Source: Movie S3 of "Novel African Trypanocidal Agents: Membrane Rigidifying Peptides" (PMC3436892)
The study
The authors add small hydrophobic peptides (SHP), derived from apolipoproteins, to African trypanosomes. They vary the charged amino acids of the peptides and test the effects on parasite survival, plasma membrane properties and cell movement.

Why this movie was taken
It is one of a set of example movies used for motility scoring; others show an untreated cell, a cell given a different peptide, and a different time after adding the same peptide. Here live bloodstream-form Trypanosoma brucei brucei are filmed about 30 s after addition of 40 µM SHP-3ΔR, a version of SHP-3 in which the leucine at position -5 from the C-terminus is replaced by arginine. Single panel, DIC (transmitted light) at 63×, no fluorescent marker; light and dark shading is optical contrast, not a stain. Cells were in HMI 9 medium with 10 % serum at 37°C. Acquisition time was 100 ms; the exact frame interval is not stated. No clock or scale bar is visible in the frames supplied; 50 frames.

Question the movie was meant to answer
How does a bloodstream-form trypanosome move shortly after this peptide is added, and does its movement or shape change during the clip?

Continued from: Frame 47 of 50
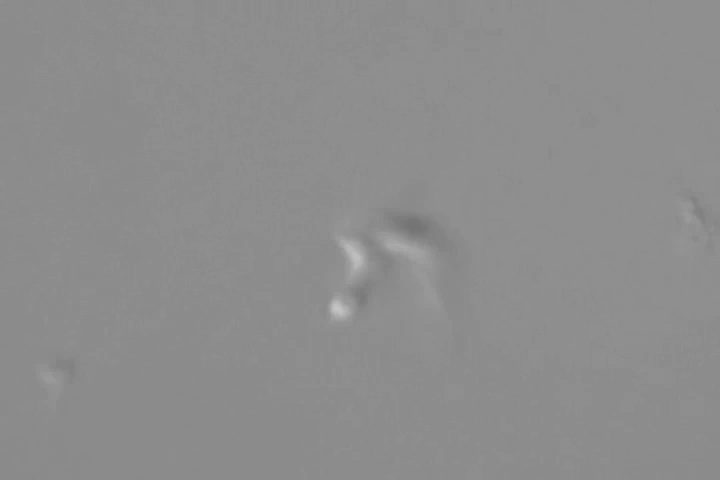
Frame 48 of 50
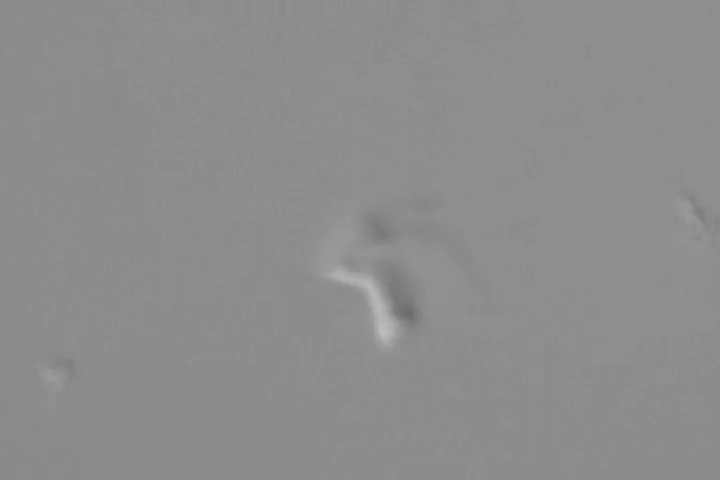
The trypanosome has rolled or bent sharply again in one step, with both flanking particles still, so its flagellum is probably still driving the body. The separate bright limb and round spot give way to one continuous, slender body with a pronounced elbow, a narrow tip at one end and a blunter end at the other. The round spot is gone, which favours frame 47's reading of a limb seen end-on and makes a lasting membrane bleb unlikely.

At the same time the opposite, arched limb fades to a faint curve. As one outline strengthens the other weakens, as expected if a single body spent more of this exposure in one position and swept quickly through the other. A folded cell or joined pair turning through the focal plane could also do this. The elbow shows that the microtubule corset still bends tightly. The cell as a whole stays nearly in place in this step, with no evident swelling or lysis.

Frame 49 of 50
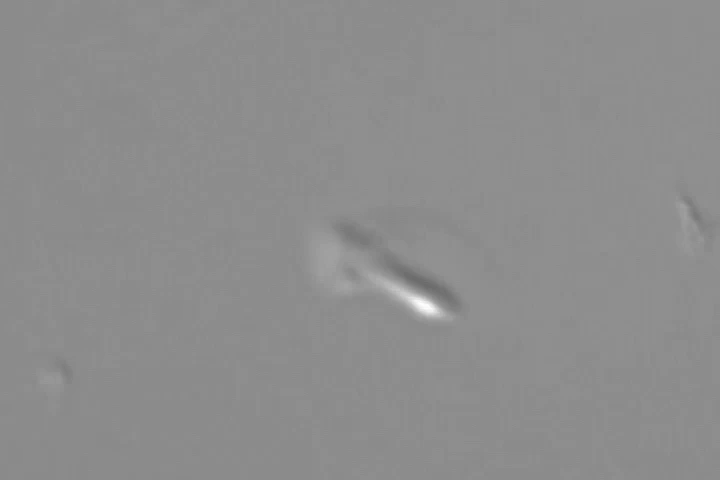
The trypanosome has sprung from a sharp elbow into a nearly straight, slender rod, while both flanking particles stay almost still, so its flagellum is probably still flexing and rolling the body. The blunter end swings sideways toward the faint arched limb while the opposite end stays roughly in place, so the cell pivots rather than clearly advancing. Reversal of the axonemal bend plus elastic recoil of the microtubule corset could straighten it this fast; a roll that turns the elbow edge-on could too.

The rod and the hazy end beside it already span nearly a full body length, and the rod's contrast is the strongest of the clip so far. The arched limb that stays faintly near its former place is therefore more likely a position the body held only briefly than a second full-sized body, though a looped flagellum or daughter out of focus is possible.

The hazy patch at the pivoting end is probably a narrow arm tilted out of focus or sweeping; a bleb cannot be excluded. The blunt end's brightening fits its new orientation and focus, and the rod shows no evident swelling.

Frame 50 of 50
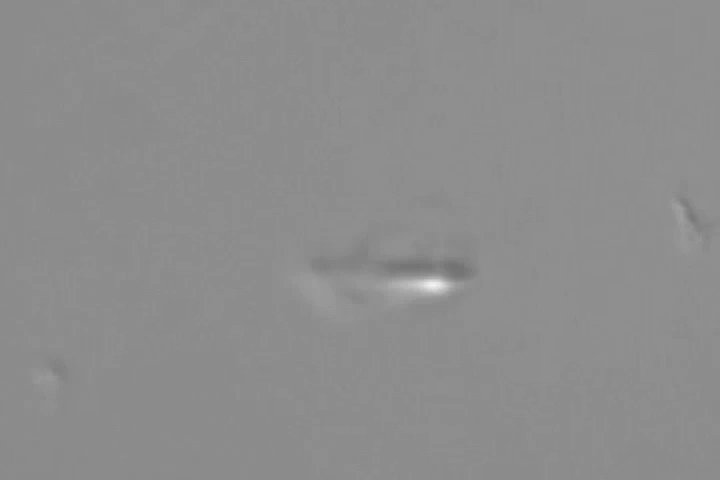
The trypanosome is still turning in the last frame, so its flagellum is probably still driving the body. The slender rod swings further the same way, its blunter end moving toward the faint arched limb as the opposite end moves away. The cell therefore rotates about its middle, while the flanking particles shift only slightly together. That fits torque from asymmetric flagellar bends, and in this step it yields almost no headway.

The hazy patch keeps its place beside the same end as the rod turns, supporting an out-of-focus or sweeping arm of this cell, though a bleb remains possible. The arched limb has almost vanished, as expected of a position the body has left.

Across the clip, about 30 s after SHP-3ΔR addition, the cell bends and rolls repeatedly and also swims. Against the particles it covers about 3.4 body lengths over frames 1–33 on a broadly constant course, and at least one more over frames 36–50. It shows no evident swelling or lysis. One cell alone cannot show whether the peptide has altered that swimming.

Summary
A bloodstream-form trypanosome swims with one attached flagellum. Dynein-driven bends in the axoneme deform a body held by an elastic microtubule corset, rolling it and, in untreated cells, pulling it flagellar tip first.

About 30 s after SHP-3ΔR addition, the elongated cell (frame 1) bends and turns repeatedly through frame 50. The frame interval is unknown, so frame numbers stand in for elapsed time. Its outline changes from rod to loop (10–11), reverses its bend (14–21), alternates between slender and looped (22–24), forks into limbs (36–41), snaps from an elbow to a rod (48–49) and pivots at the end.

The cell also swims. One particle can be followed from frame 1 to 33, and its spacing to a second holds through frame 24. Relative to it the cell covers about 3.4 body lengths, roughly a tenth of a body length per frame, on a broadly constant course. Against another particle it covers about 1.1 body lengths over frames 36–50, slowing to about a quarter over 46–50. The cell meets a loose particle on its way (18–21) and leaves it displaced by about a fifth of a body length. Beat rate, ATP and peptide binding were not measured.

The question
Shortly after SHP-3ΔR addition, the cell is vigorously motile. It swims progressively, mostly with the filament-bearing end leading, while its body beats through large bends and rolls. Frames 4–7, 16–19, 26–28 and 41–43 show advance while nearby particles hold still; frames 47–50 show mainly turning on the spot. The operator reframes the field along the way, so position in the field hides the travel. If a frame lasts at least its 100 ms exposure, the speed is at most about one body length per second.

Shape changes continually and reversibly, with no evident lasting swelling, rounding or lysis, and no stop in movement by frame 50. In the untreated clip the body is mostly one crisp outline with blur near the tip, and that cell also advances. In the clip with SHP-3, which its authors call hyperactivated, the front half fans into several positions per frame, much as here. In the clip taken 10 min after SHP-3ΔR, another cell with a thick, sharp rear half advances less than a hundredth of a body length per frame over its first half. These are single cells with unstated frame intervals, so they suggest early vigour and later restriction without proving either.

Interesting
1. *Recurring two-limbed shape (11, 23, 36, 41).* The limbs cross like transparent outlines, and two arms together carry less contrast than one rod. One body recorded at several moments of its beat in a 100 ms exposure explains this best; beats of about 18 per second are known from other work (PMC3499580). Confidence is moderate, because a dividing or folded cell out of focus could also look weak. Millisecond exposures, then DNA and paraflagellar-rod staining of the same cell, would decide.

2. *Sustained travel after peptide (1–33).* In untreated culture medium only about a quarter of bloodstream forms swim persistently, and cells late in division tumble (PMC3499580). This cell may be a natural persistent swimmer or one stimulated by the peptide. Confidence is high for travel and low for the cause. Fixed-stage, high-speed tracking of many cells with and without peptide would test it.

3. *Tight bends that reverse (47–50).* The corset apparently stays flexible, although rolling exaggerates some changes. Confidence is moderate for flexibility and low for normal mechanics. Three-dimensional curvature measurements in treated and untreated cells, with a membrane-fluidity probe and dye exclusion, could separate altered membrane mechanics from membrane damage.

